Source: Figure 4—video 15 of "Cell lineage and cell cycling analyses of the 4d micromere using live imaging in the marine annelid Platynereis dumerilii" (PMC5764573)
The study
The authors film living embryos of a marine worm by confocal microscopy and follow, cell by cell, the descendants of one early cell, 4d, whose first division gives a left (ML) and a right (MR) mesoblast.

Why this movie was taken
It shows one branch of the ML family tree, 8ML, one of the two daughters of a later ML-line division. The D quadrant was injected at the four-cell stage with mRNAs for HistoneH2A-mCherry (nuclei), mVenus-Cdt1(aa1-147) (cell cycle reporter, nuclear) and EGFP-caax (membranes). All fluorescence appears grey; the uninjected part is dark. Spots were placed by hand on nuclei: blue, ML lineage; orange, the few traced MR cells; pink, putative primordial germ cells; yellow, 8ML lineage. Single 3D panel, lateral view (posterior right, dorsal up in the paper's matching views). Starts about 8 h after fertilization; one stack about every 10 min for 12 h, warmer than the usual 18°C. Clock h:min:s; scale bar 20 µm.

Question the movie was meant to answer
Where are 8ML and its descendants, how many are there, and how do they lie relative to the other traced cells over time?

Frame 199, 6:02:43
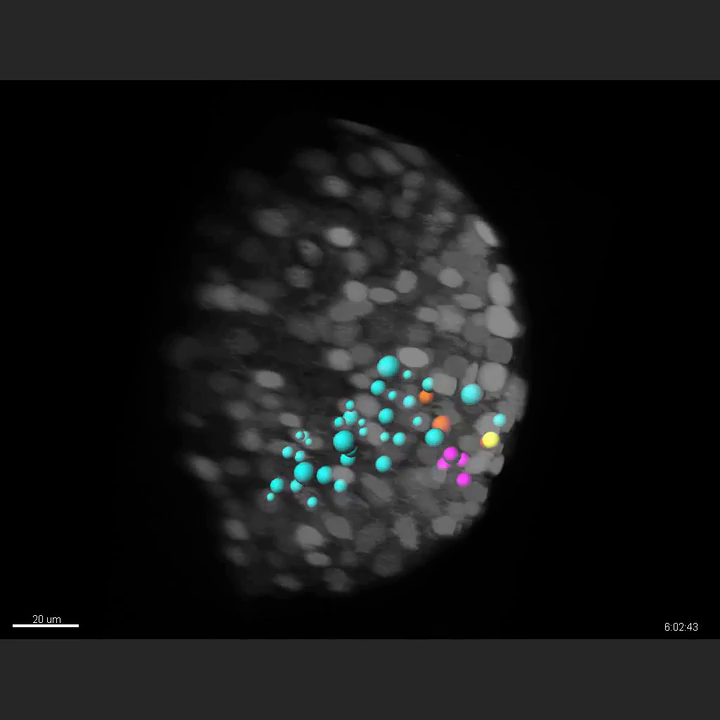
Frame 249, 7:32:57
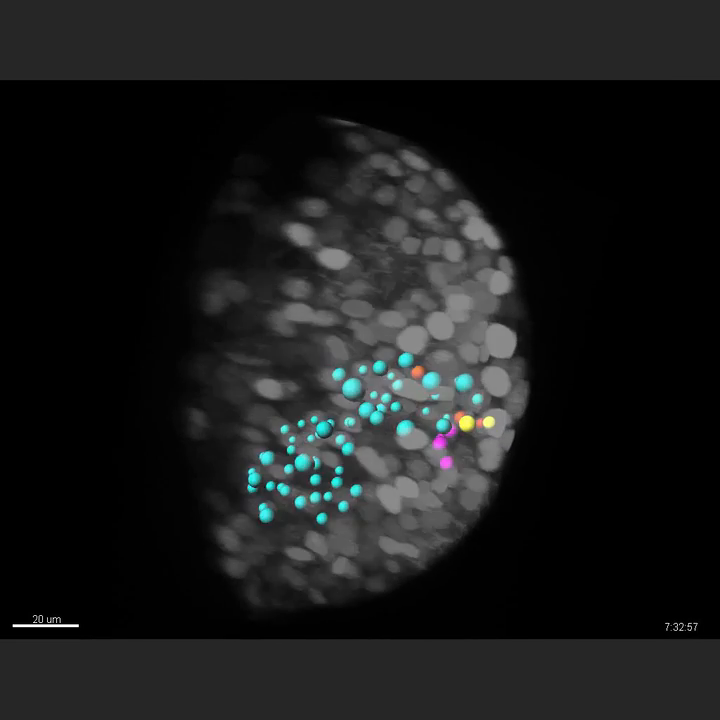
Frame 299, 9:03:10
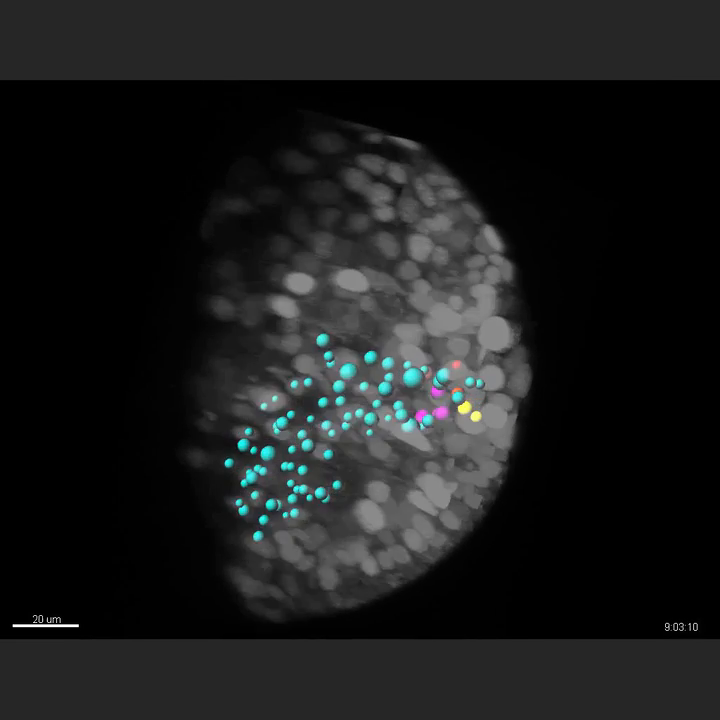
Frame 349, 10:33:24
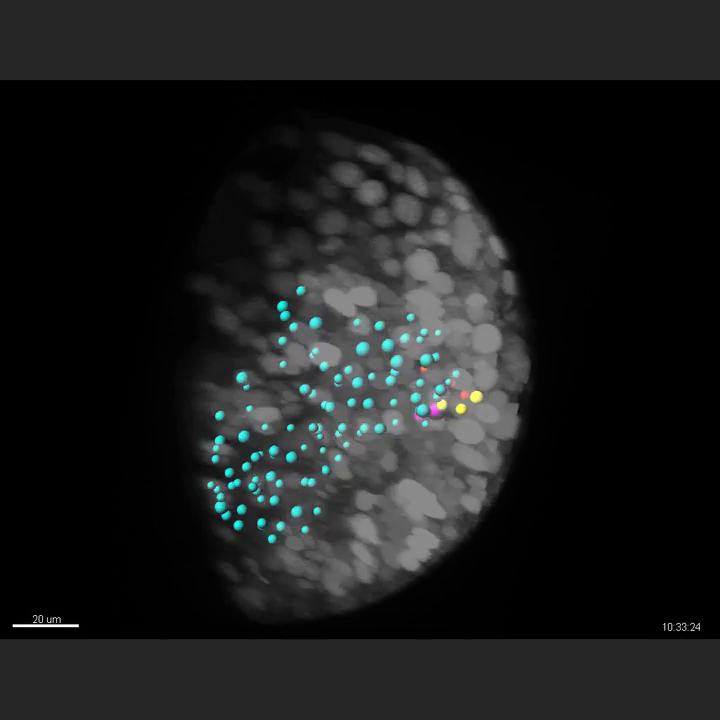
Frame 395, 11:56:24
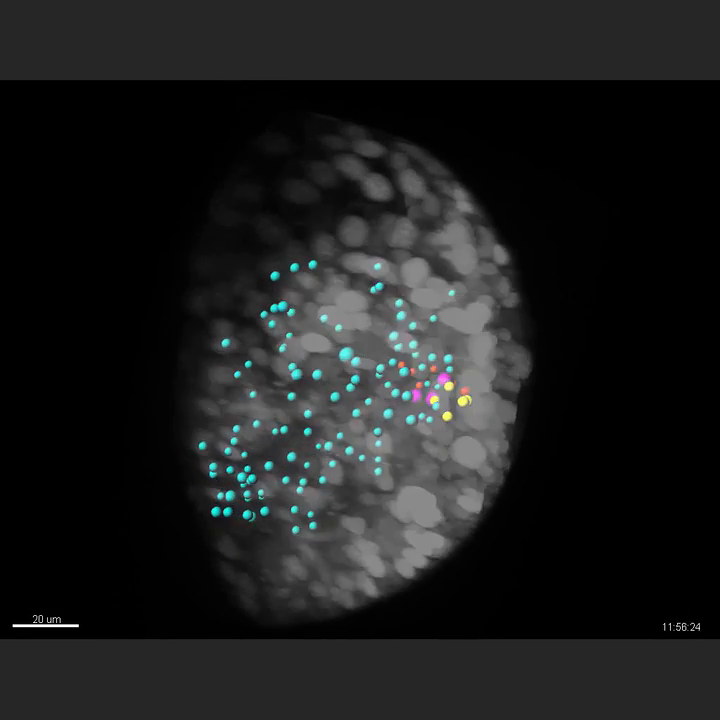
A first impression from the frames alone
A single traced cell, later a close pair, appears to lead a narrow dorsal arm of mesoderm. Seen: from about 7:51 one ML spot sits ahead of the band's dorsal edge. By about 9:03-9:10 two close spots occupy the tip, and a tip pair or trio stays there to the end while a sparse arm forms behind. From 8:12 to 11:56 the tip advances roughly 28 µm in projection (about 7-8 µm/h). The 8ML group rises only a few µm and the ventral edge of the anterior field stays almost still. Inference: the dorsal spread noted earlier may be local and led by a few cells that divide on the way, not uniform swelling of the band. Being carried by overlying ectoderm is the main alternative. Spot identity between frames is inferred from position.

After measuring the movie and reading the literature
Segment mesoderm spreads dorsally; leader cell unproven
In one worm embryo the cells at the upper tip of the left mesoderm really move upward, but they are simply the upper edge of the second-segment clone, and the third-segment clone next to it rises just as fast, so a single leader cell is neither shown nor needed.

What cannot be tested here comes first: there are no 3D tracks, no separate ectoderm layer, no visible protrusions and no ablation, so whether any cell leads is open. All time-lapse data are one embryo.

The sighting itself holds. In the sister movie that paints the 7ml clone yellow, every tip spot shown is yellow. One spot is topmost from about 8:15, two level spots replace it at 9:10, and three or four follow after about 10:40. The tip climbs 91 pixels, about 27 micrometres, at roughly 8 micrometres per hour. At 7:51 it is not yet clearly ahead.

The inference is partly supported. The spread is not uniform swelling of the band: the 8ML group rises about 4 micrometres and the anterior ventral edge stays still. But the tip is not special. In 2 of 2 labelled clones the dorsal edge rises at the same rate, 26.1 pixels per hour in 7ml and 26.5 in 8ml; the remaining anterior cells gain 68 pixels, by subtraction. Within 7ml, the upper tenth moves 85 pixels against 88 for the top, the median 30, and the ventral edge moves 35 the other way. The tip is an outlier of its clone at 0 of 23 time points, although that test is weak with so few cells.

Some results go against a simple picture. 8ml extends almost only dorsally, and its top moves from 1.1 to 2.0 standard deviations from the mean. The 7ml tip bulges weakly, up to 2.3, in the middle of the period. Two-way stretch is therefore a statement about 7ml alone.

Carriage by ectoderm is disfavoured: nine of nine fixed windows of grey nuclei moved ventrally, by 2 to 46 pixels, though two near the tip barely moved and their layer is unknown.

The paper supplies the ordinary setting. 7ml makes left segment 2 in all three of its samples; its cells lie beneath two chaetal sacs at 12 hours; and in another larva the band spreads dorso-ventrally as sacs form, each block then surrounding a pair. Figures 3 and 5 to 8 add no tip track or leader. The staging paper confirms a dorsal and a ventral sac per segment.

So the arm is most likely the dorsal part of segment 2 mesoderm; its relation to the sac before 12 hours is inferred, and what drives the rise is unknown. What is left as new is a rate and a position-inferred tip lineage.

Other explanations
1. Leader cell or pair pulling the arm, 0.08. For: one continuous tip lineage, topmost about 3.7 h, weak bulge. Against: 8ml and the anterior cells rise without it; tip not an outlier at 0 of 23 time points. A low-power null and blended membrane signal cannot exclude it.
2. Passive carriage by ectoderm, 0.05. Against: spot-masked block matching gave net ventral motion in 9 of 9 fixed windows (+2 to +46 px) and 8 of 9 followed windows (-1 to +46), while the tip went 91 px dorsally; synthetic shift recovered exactly. A bright nuclear pair goes from y 279 to a merged blob near 318. Limits: two windows near the tip moved little (+8; +2 fixed, -1 followed); layer unknown; match scores 0.68-0.93; followed windows drift sideways.
3. Rigid rotation or drift, 0.02. Against: dorsal edges rise, 7ml ventral edge falls, anterior ventral edge still. Whole-outline centroid shifts 5 px ventrally, the wrong way and too small; outline extremes were cut by my crop, so this is a weak check.
4. Successive cells or tracing error, 0.03. Against: manual Imaris lineage, constant 7ml colour. Identity within 7ml is still inferred from position.
5. Uniform swelling of the whole band: against, 8ML and the anterior ventral edge hardly move.

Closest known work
PMC5764573 (source, opened), nearest: same cells; reports segmental clones, dorso-ventral spread of the band and mesoderm around the chaetal sacs. Left as new: only the rate (about 7.8 um/h), the tip's position-inferred sub-lineage, and equal rise of 7ml and 8ml dorsal edges.
PMC3027123 (Platynereis staging, passages opened): mesodermal bands grow in the hyposphere; each larval segment has dorsal and ventral chaetal sacs. No cell tracking in passages read.
PMC2949861 (Capitella fate map, passages opened): bands come from 3c and 3d; no live spreading in passages read.
PMC5356439 (Platynereis Notch and chaetogenesis): search hit, not opened.
Searches gave nothing closer; older leech and Platynereis work may lie outside the collection.

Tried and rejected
Tip peculiar to 7ml: rejected, 2 of 2 labelled clones rise alike. Tip as outlier of its clone: 0 of 23 time points, low power. Carriage by ectoderm: 9 of 9 fixed windows move the other way, two of them barely. My first draft said 'four windows, +8 to +46' and implied shape-preserving two-way stretch in general; the full results are nine windows, +2 to +46, and two-way stretch in 7ml only. Outline check limited by crop. Repeated frames: normal 5.5-frame repeats. First script failed. 3ml and 4ml movies opened before the clone was known, not used. The 6ml movie could not be opened (limit reached), so 6ml is by subtraction only.

